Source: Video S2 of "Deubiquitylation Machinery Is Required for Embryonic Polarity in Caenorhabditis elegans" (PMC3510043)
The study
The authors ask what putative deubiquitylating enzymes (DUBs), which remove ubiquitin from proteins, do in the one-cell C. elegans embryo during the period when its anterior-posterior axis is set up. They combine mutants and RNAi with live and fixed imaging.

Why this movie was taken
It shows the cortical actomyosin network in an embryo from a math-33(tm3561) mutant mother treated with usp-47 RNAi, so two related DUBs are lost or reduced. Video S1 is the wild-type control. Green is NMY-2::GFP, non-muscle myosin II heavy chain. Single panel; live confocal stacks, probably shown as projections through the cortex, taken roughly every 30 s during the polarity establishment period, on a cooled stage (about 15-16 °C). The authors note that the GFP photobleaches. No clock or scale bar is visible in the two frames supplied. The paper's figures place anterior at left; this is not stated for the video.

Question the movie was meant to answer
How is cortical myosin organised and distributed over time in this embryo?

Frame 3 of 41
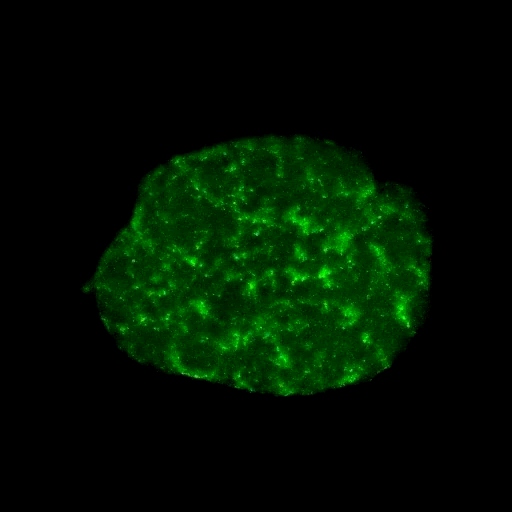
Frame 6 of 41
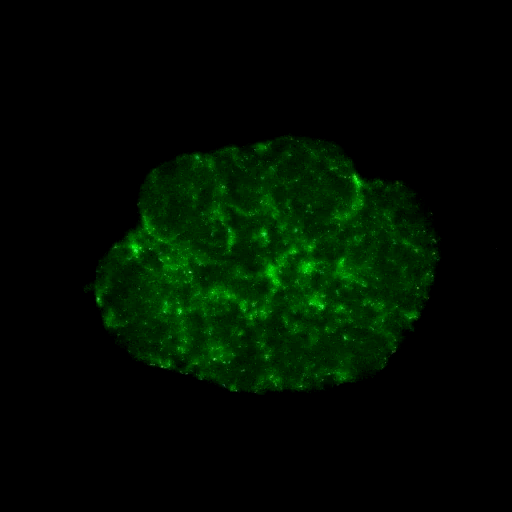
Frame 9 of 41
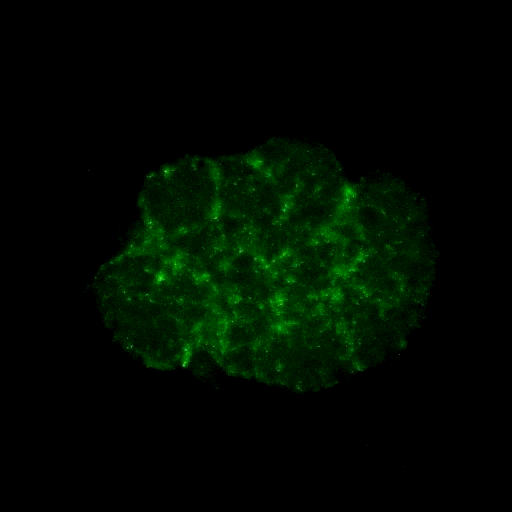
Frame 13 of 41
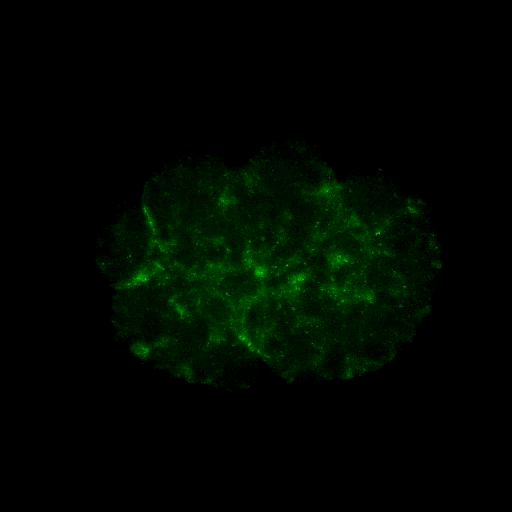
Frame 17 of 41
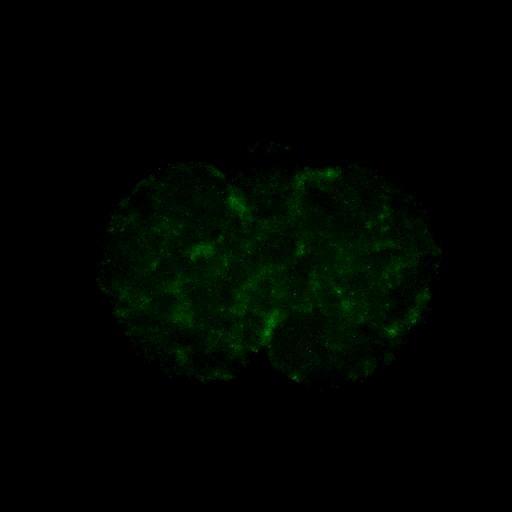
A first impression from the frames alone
Two furrows migrate in opposite directions along the embryo until they face each other. Seen in the frames: the cleft on one flank starts far from the presumed polar body and, between about frames 3 and 21, moves toward it by roughly a fifth to a quarter of the embryo's length. From frame 10 to 25 the furrow on the opposite flank moves the other way by nearly a fifth. They become aligned slightly beyond mid-embryo and then stop. The notes treat the alignment as probable chance and follow each furrow only in pieces; across the movie it looks like a slow convergence. Inference: folds may be carried by cortical movement that differs between flanks, so averaging over the whole width would hide real axial motion. Alternatively, myosin may be recruited progressively on one wall of each furrow so that the fold travels as a wave. Estimates are by eye from the contact sheets.

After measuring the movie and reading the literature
Worm egg surface turns, bringing two folds opposite
In one mutant worm egg, the visible surface slowly turns by about 20-30 degrees and carries most of the movement of two folds on opposite sides, which end up facing each other across the egg.

What is not tested comes first. One myosin movie exists for this genotype and one for wild type, without polarity or centrosome markers and with one cortical surface visible. The cause of the motion is therefore inferred.

The worm egg is wrapped in a contractile skin that ruffles and normally flows toward the future head. In this mutant embryo axial flow is near zero, +0.4 px per frame against -4.2 in the wild-type movie, yet the surface moves.

The first reader saw the furrows correctly. The top cleft moves from x=380 to about 292 and the bottom one from 223 to about 285, 26% and 17% of embryo length in opposite directions. The line joining them goes from 34 degrees off transverse at frame 10 to about 2 at frame 24. An earlier bottom notch is replaced at frames 9-10 rather than moved. Apices after frame 14 were partly read by eye, and bleaching prevents a test of whether they stop.

Are folds carried or do they travel as waves? Correlating patches of myosin texture shows the top moving left, left side down, bottom right and right side up. From frame 14 the turn has one sense in 10 of 10 frame pairs. With non-overlapping windows the flanks slide oppositely in 11 of 14 pairs and the ends in 14 of 14. The method recovers a known shear and reverses with time. Texture beside the apices moves at 60-85% of furrow speed, and summed rotation over frames 10-20 is 22.7 degrees against 24.8 for the furrow line. Against this, a first small-window test found almost no carrying at the top apex, and fitted rotation is weak before frame 10. Mostly carried, with some propagation, fits best.

Part is ordinary: the opposite motion of the two ends is also in wild type, 17 of 20 pairs, as known chiral flow predicts. The flank component was not detected there (11 of 20 pairs negative). Video S5, same genotype, shows furrows converging, 53 to 18 px, but no significant texture turn in a poor tracer. Video S4 has no clear paired furrows.

The source paper does not report this; Figure 4A appears to show this embryo, and its midline kymograph cannot show opposite flank motions. The nearest work opened describes axis convergence, in which a misplaced polarity axis turns to match the egg. What remains new is one embryo in which such a turn occurs with little axial flow.

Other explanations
1. Folds propagate by recruiting myosin on one wall. For: 15-40% of apex speed is unexplained; the hand-over at f9-10. Against: texture moves the same way on each flank. About 0.1 as main cause; a minor share is likely.

2. Chiral counter-rotation of the two halves. For: right-minus-left motion is -8.6 here and also -6.3+/-1.6 in wild type (17 of 20 pairs); known effect. Against: it does not itself move flanks in opposite axial directions; that component is +4.2+/-1.4 here and -0.5+/-1.2 in the one wild-type movie. It may drive the turn indirectly; about 0.2 as cause.

3. The whole cell turns inside its shell, rather than the cortex slipping. Not distinguishable with one surface; compatible with the best explanation. Slide rotation is unlikely: the fitted outline's long axis stays within about +/-4.5 deg. Outline ends stay put in x, but the centroid shifts about 10 px in y late, as the top edge bleaches below threshold or by drift.

4. Bleaching or threshold artefact. Against: texture motion does not use the outline, and the f3-13 trace precedes severe bleaching. Late apex positions are affected. About 0.03 for the core result.

5. Chance alignment of separate ruffles. For: 2 embryos only, and a hand-over is seen. About 0.15.

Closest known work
PMC13630317 (opened), nearest: after lateral symmetry breaking the embryo polarises and rotates until its axis aligns with the egg's long axis (axis convergence). It describes Bhatnagar et al. 2023 (Curr Biol 33:5096), where the pseudocleavage furrow reorients perpendicular to the long axis. Same: an oblique cortical boundary becoming transverse in the zygote. Differs: normally polarising embryos with PAR-2 and centriole markers; here, one embryo with little axial flow and no polarity marker. Bhatnagar 2023 was not found in the search and not read.

PMC11194556 (opened): an oblique cytokinetic ring turns the embryo inside its shell. Similar mechanics, two-cell stage.

PMC4269833 (opened): chiral counter-rotating flow in the zygote. Accounts for the right-left component only.

PMC6803361 (opened): rotational flow in compressed embryos at cytokinesis; another stage and axis.

PMC5117871 (abstract only): flow aligns actin into a furrow.

Left as new: only the setting, one embryo with almost no net axial flow.

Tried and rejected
Hull tracking of the top furrow after f14 (noisy; the 0.5 threshold gave unreliable tracks). Small-window velocity beside the furrow went against carrying at the top apex; repeated with larger windows and quality limits, it supports partial carrying. Two-pole convergence: du/dx -0.003+/-0.003 overall, -0.018+/-0.008 only in f10-13, and no clear mid-band enrichment of foci; rejected. Texture rotation in S5: not significant.

